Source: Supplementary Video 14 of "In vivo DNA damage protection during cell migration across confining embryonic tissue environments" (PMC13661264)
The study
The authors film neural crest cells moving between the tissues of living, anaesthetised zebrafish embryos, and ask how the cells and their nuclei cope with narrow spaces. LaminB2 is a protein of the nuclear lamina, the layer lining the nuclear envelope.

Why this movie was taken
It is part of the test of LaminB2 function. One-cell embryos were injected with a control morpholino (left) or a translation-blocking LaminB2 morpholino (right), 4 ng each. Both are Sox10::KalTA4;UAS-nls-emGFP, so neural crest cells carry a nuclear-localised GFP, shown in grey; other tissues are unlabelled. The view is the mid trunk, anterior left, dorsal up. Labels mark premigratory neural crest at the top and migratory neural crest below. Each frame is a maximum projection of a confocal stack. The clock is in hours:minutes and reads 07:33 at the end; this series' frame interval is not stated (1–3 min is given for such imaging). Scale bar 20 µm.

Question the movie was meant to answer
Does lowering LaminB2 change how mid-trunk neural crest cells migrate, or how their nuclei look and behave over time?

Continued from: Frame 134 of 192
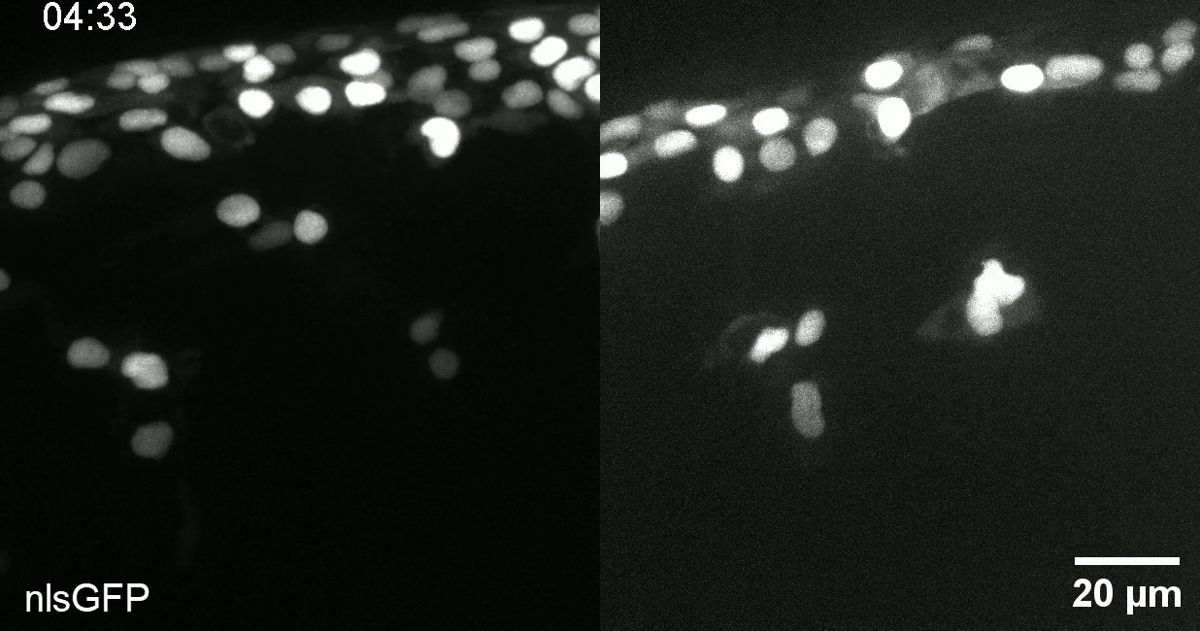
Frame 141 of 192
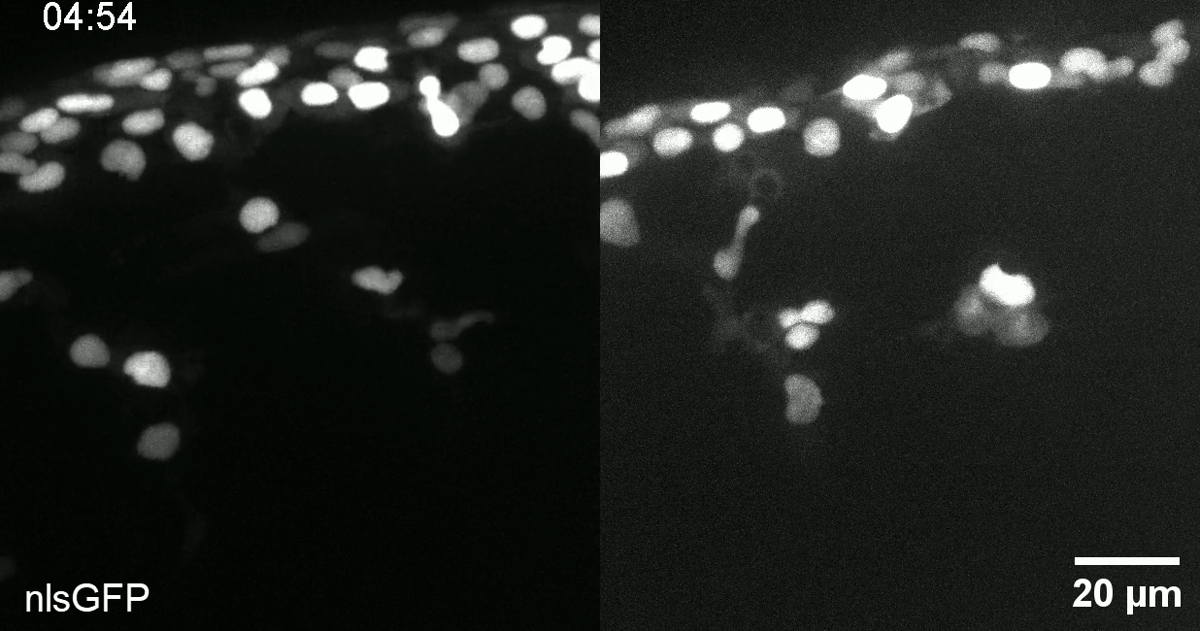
Crest cells in both embryos now make fast passages in which the nucleus is stretched thin. In the morphant, the posterior daughter of the recent division below the dorsal row narrows and descends by 04:42, behind a faint ventral process, only about 50 minutes after its chromosomes separated. By 04:48 its nucleus is a dumbbell about 17 µm long, and by 04:54 it shortens as its bulk gathers in the ventral end. A dim cytoplasmic ring remains above, so this cell too seems to pull its nucleus through before retracting its rear. The ring surrounds a reporter-free body about 4 µm across, like those seen inside the cell as it divided, so it may be a vacuole or engulfed material rather than an outside obstacle.

A control daughter does much the same: it leaves its sister, strings out into beads at 04:48 and is a two-lobed body about 10 µm long by 04:51, about 14 µm away, still lobed at 04:54. Another control nucleus grows a thin tail, and a bright dorsal one pinches in two, so severe deformation is again shared.

The dimmer cell of the morphant's posterior pair loses its nuclear outline by 04:36 and shows two dim bodies by 04:54. Division is likely, though no chromosome plate is resolved. LaminB2 dependence remains unproven.

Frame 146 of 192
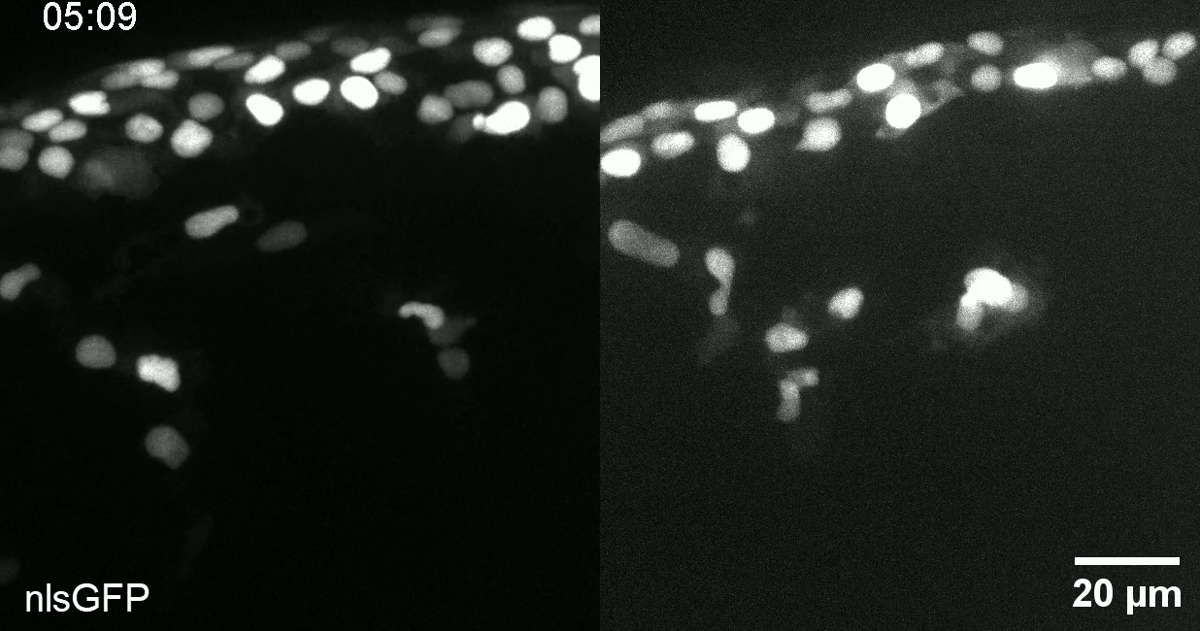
Crest cells in both embryos keep squeezing forward, and rear retraction follows nuclear passage. In the morphant, the cytoplasmic ring left above the dumbbell nucleus collapses and is nearly gone by 05:06, supporting a nucleus-first sequence. That nucleus gathers ventrally, then narrows again toward its ventral process, probably at a second constriction. Its bilobed neighbour draws out at 05:00 and is compact by 05:09, several micrometres posterior, while the ventral daughter's nucleus folds into a hook without advancing. The posterior pair's two dim bodies sharpen on either side of the bright nucleus, strengthening the case for division.

Control nuclei behave similarly. One daughter becomes three-lobed by 05:00, perhaps pulled toward competing openings, then a bent rod about 10 µm along. Its sister elongates abruptly after 05:03 and moves anteriorly, leaving a faint ring behind.

One dorsal nucleus in each embryo turns diffuse, probably entering mitosis. Severe, reversible deformation still does not distinguish the groups.

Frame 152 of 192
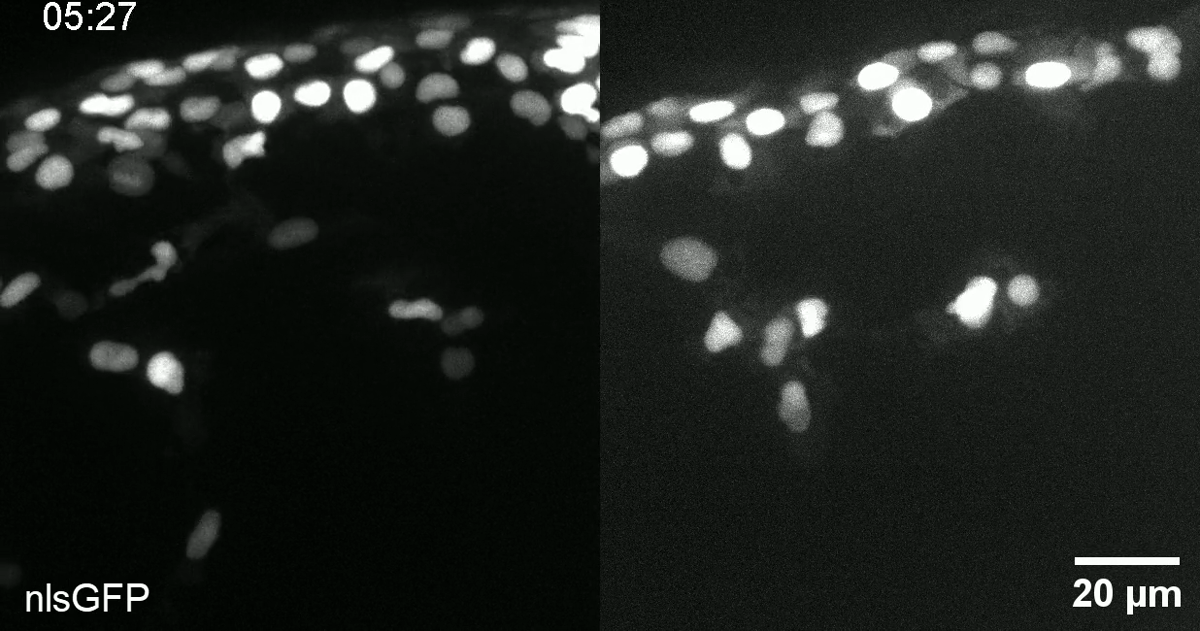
Crest nuclei in both embryos now build up strain slowly at probable constrictions, then pass quickly. In the morphant, the dumbbell nucleus shifts its bulk ventrally from 05:12 while a thin neck holds back a shrinking dorsal lobe; between 05:24 and 05:27 that lobe is drawn in, leaving one compact, angular nucleus. nlsGFP stays nuclear, so there is no sign of lasting rupture. A large, dim follower abuts the dorsal lobe and changes from rod to broad oval; whether it pushes is unclear. The ventral daughter's hook straightens and fills out, while one dim posterior daughter separates as a smooth, round nucleus.

The most ventral control cell makes a comparable passage: after 05:15 its nucleus stretches, pinches and slides about 18 µm into the site of its earlier faint streak, supporting a leading process. Another control nucleus folds, crumples and is now drawn into a thin, bent strand. Dorsally, the diffuse control cell shows a faint plate, supporting mitosis. LaminB2 reduction has not prevented passage or recovery.

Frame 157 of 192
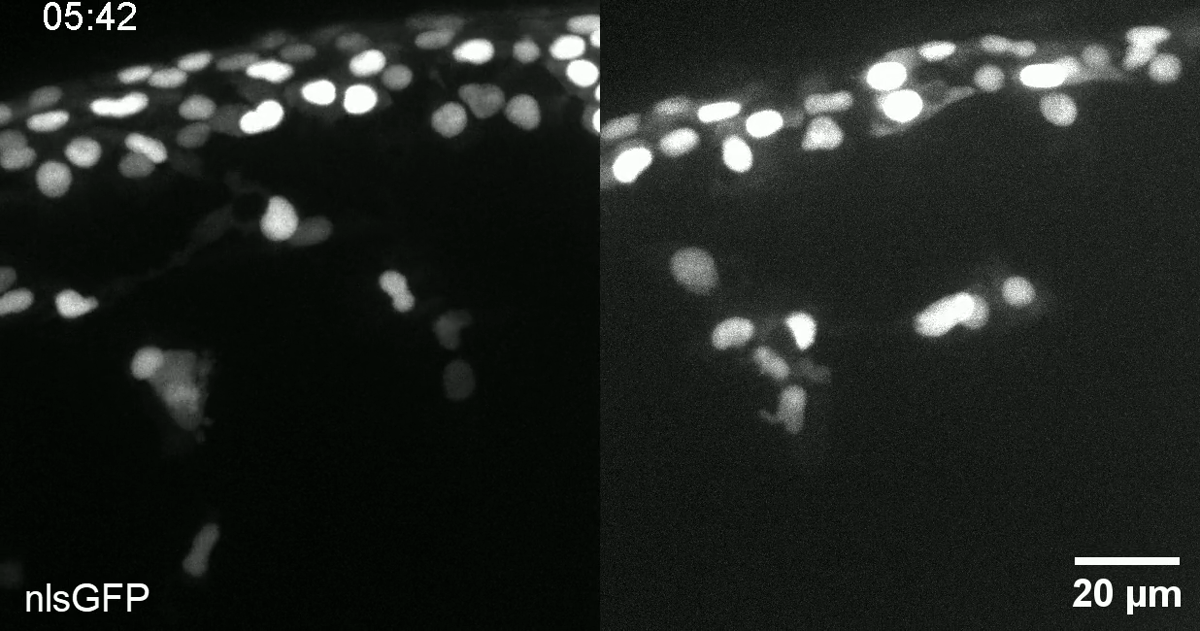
Control crest cells make two fast passages along what looks like one route. The strand-like nucleus strings into beads at 05:30 and is compact by 05:36, about 19 µm farther along, most of it covered in the first three minutes. Behind it, the folded nucleus below the dorsal row tapers ventrally and drops about 13 µm between 05:30 and 05:33, filling out beside a dim neighbour while a thin cytoplasmic arc lags dorsally. A faint strand links the two cells' positions; it may be the leader's tail or the follower's leading process.

Nearby, a bright control cell loses its nuclear outline from 05:36, and nlsGFP fills a fan-shaped, ragged-edged body. Mitosis is likely, but without a plate, rupture or cell death remains possible. The dorsal cell with the faint plate gives way to two dim bodies, supporting division.

In the morphant, a nucleus leaves the dorsal row within about six minutes and rounds up just below it. The angular nucleus relaxes to an oval, while the ventral cell extends a small side projection. Exit and shape recovery still occur with LaminB2 reduced.

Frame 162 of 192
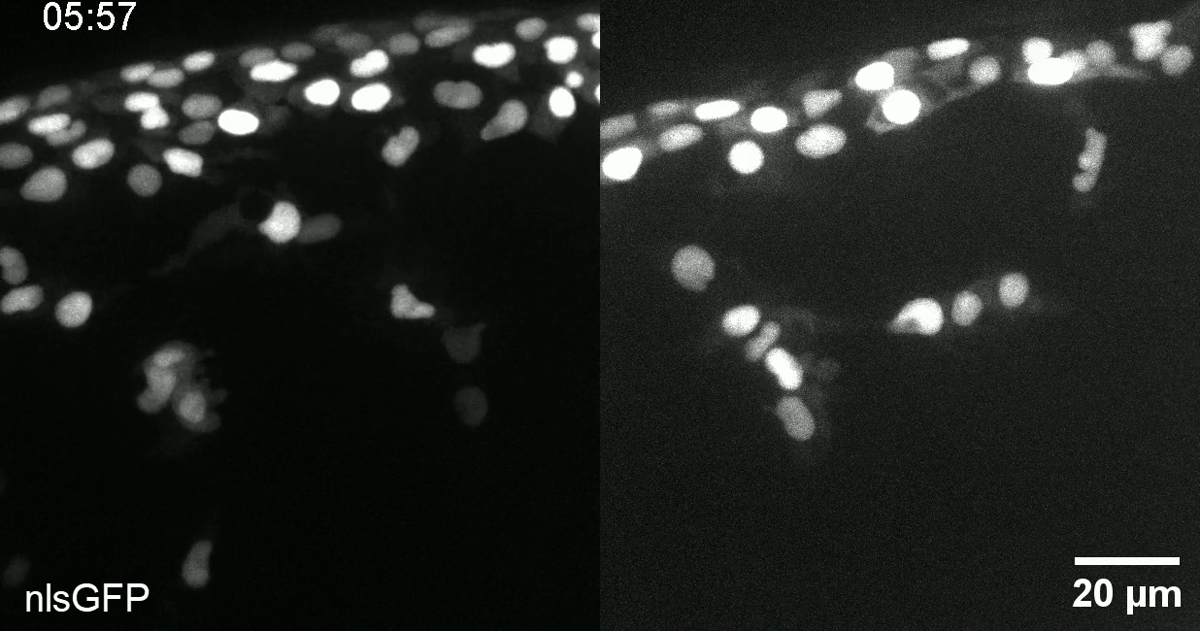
Both embryos send another crest cell out of the area just below the dorsal row, with the nucleus deforming as it moves. In the morphant, the round posterior nucleus tapers toward a faint ventral process by 05:51. It becomes a beaded rod by 05:54 and has shifted about 10 µm by 05:57, still three-lobed, so recovery is not yet shown. The control counterpart pinches into two lobes at 05:51 and moves a similar distance ventrally and anteriorly.

Further down the morphant path, the bright, wedge-shaped nucleus beside the relaxed oval one slips about 8 µm into line between its neighbours after 05:54, becoming slightly waisted. The ventral nucleus loses its side projection and smooths, again recovering.

The control fan-shaped cell resolves into irregular, ragged-edged bodies by 05:54. Division remains plausible, but a neighbouring nucleus overlaps it, and without clean daughter nuclei cell death is not excluded. Nearby, the follower's cytoplasm persists around a round, reporter-free gap beside its nucleus, either an unlabelled obstacle it has wrapped or a vacuole-like body inside it. The faint strand stays joined to this cytoplasm while the leader's nucleus rounds up, favouring a follower's process.

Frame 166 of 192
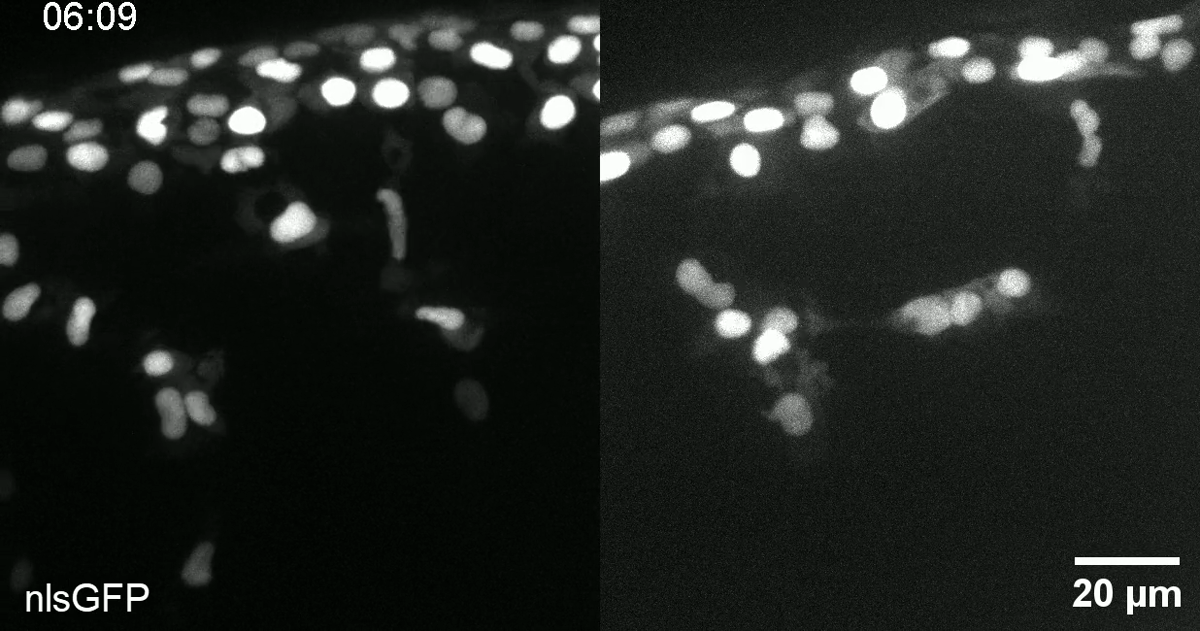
A control crest cell forces its nucleus through what is probably a very narrow channel. Its rounded, notched nucleus extends a thin ventral lobe at 06:06, and by 06:09 it is a rod about 15 µm long, its centre some 11 µm further ventrally after three minutes. Faint cytoplasm lies both ahead of it and behind it in a dorsal ring, so the cell front has probably passed before the nucleus. Another control nucleus, just beneath the dorsal row, strings out from 06:03 and regathers about 11 µm posteriorly. By contrast, the morphant's beaded nucleus stays elongated and slips slightly back, so this passage stalls.

In the morphant's posterior trio, the bright nucleus loses its outline after 06:06 and nlsGFP spreads through its cell body. Mitotic entry is likely, but rupture is not excluded. The anterior round nucleus becomes bilobed toward its ventral neighbours, one of which backs up.

The control's ragged bodies resolve into three discrete nuclei, favouring division beside a neighbour over death. The follower's faint process retracts, so it did not commit to that route.

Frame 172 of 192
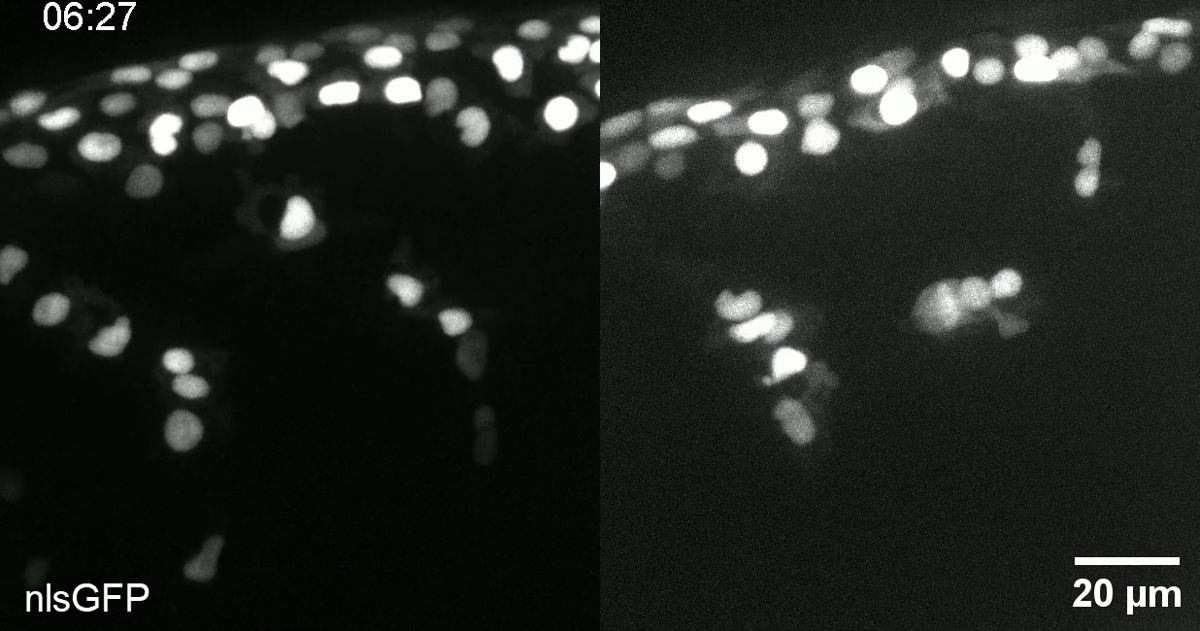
The control crest cell in the narrow channel finishes its passage: its rod-like nucleus gathers ventrally, leaving a tapered tail at 06:12, and is compact by 06:15, about 11 µm along. Its dorsal cytoplasm lingers and shrinks by 06:27, again nucleus first, rear later. The two-lobed control nucleus beneath the dorsal row instead pinches at 06:15–06:18 and retreats about 8 µm into the row, so deformation need not mean commitment to the path.

The stalled morphant nucleus bunches dorsally into three lobes, then re-extends after 06:18 and by 06:27 is a dumbbell about 6 µm ventral of where it was at 06:09. That only regains the ground it had lost since 05:57, so it has neither cleared the stall nor recovered its shape.

In the morphant trio, the diffuse cell extends a long anterior process until 06:21, then retracts it and rounds up by 06:27 around a brighter band. This is probably mitotic rounding with a chromosome plate, making rupture less likely. The anterior round-to-bilobed morphant nucleus moves about 8 µm to its neighbours and folds into a C, perhaps from crowding.

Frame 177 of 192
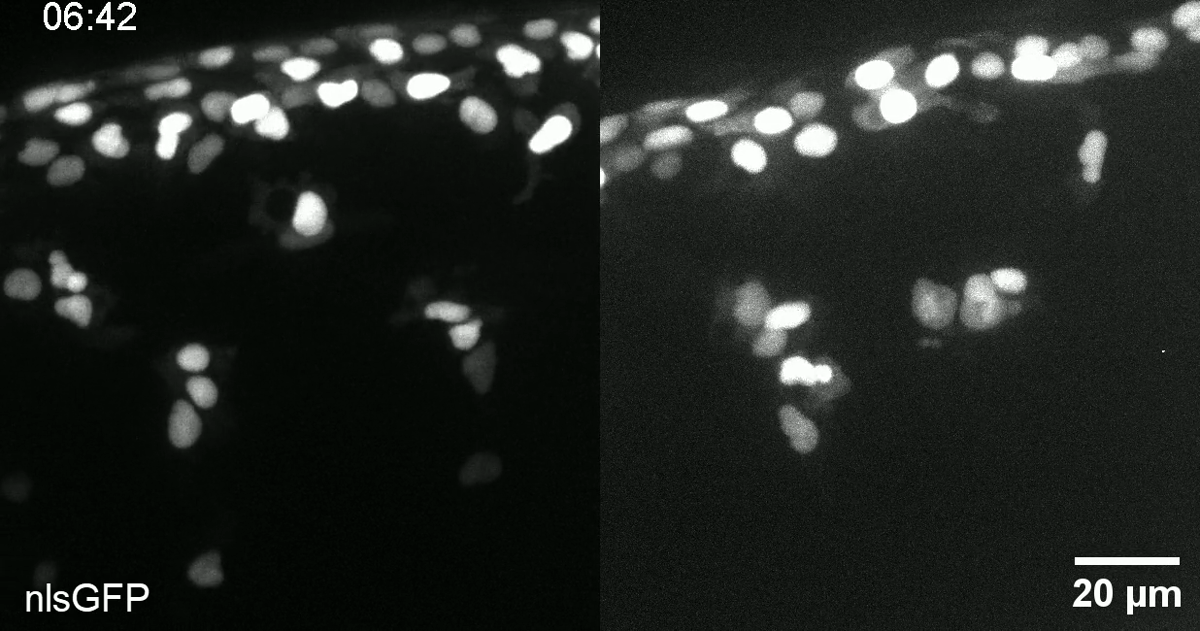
The diffuse cell in the morphant's posterior trio divides: its reporter-rich band, probably chromosomes, is distinct at 06:33–06:36, separates by 06:39 and gives way to two bodies at 06:42, so its earlier nlsGFP release was mitotic rather than rupture. In the anterior cluster, the C-shaped nucleus turns broad and diffuse, possibly entering mitosis, while the bright nucleus extends a bead posteriorly. The posterior dumbbell slips back about 4 µm as it crumples at 06:33, then re-elongates, so its stall continues.

In control, confined movement continues, though not always ventrally. One nucleus strings out at 06:33, passes its neighbour and backtracks about 14 µm dorsally and anteriorly, ending lobed. A dim nucleus bends and slides about 15 µm anteriorly beneath the dorsal row, recovering by 06:36. Posteriorly, a flattened nucleus joins its neighbour, its cytoplasm trailing, and the dim two-lobed nucleus becomes one body as it descends. Below a bright dorsal-row nucleus, a branched process grows ventrally as that nucleus elongates, but a dim body lies against it, so which cell is probing for an exit is unclear.

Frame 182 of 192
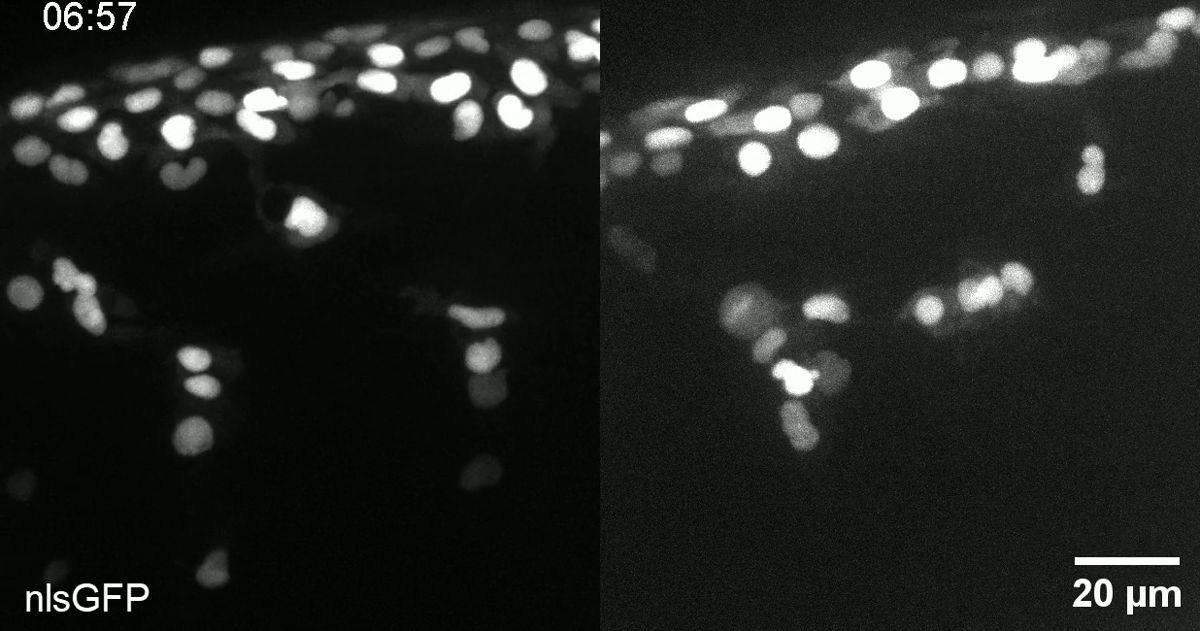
A new morphant crest cell heads into mitosis while its neighbours finish: the broad, diffuse nucleus in the anterior cluster rounds up by 06:48 and shows a faint oblique band by 06:57, probably a chromosome plate. The posterior trio's divided cell now has discrete nuclei, so nlsGFP import has probably resumed despite LaminB2 reduction. The bright anterior nucleus flows into its posterior bead by 06:45, then pushes a lobe back anteriorly after 06:51, and a neighbour elongates and shifts about 7 µm posteriorly. The posterior dumbbell pinches more sharply but gains only a few micrometres.

In control, the lower nucleus of the posterior pair slips ventrally and rounds up, while its flattened neighbour stretches transversely, perhaps blocked. The bright dorsal-row nucleus pinches at 06:45, then retreats about 8 µm and becomes bean-shaped. The ventral process stays behind beneath the dim body, so it probably belongs to that neighbour, and the bright cell has not left. Both groups still deform reversibly.

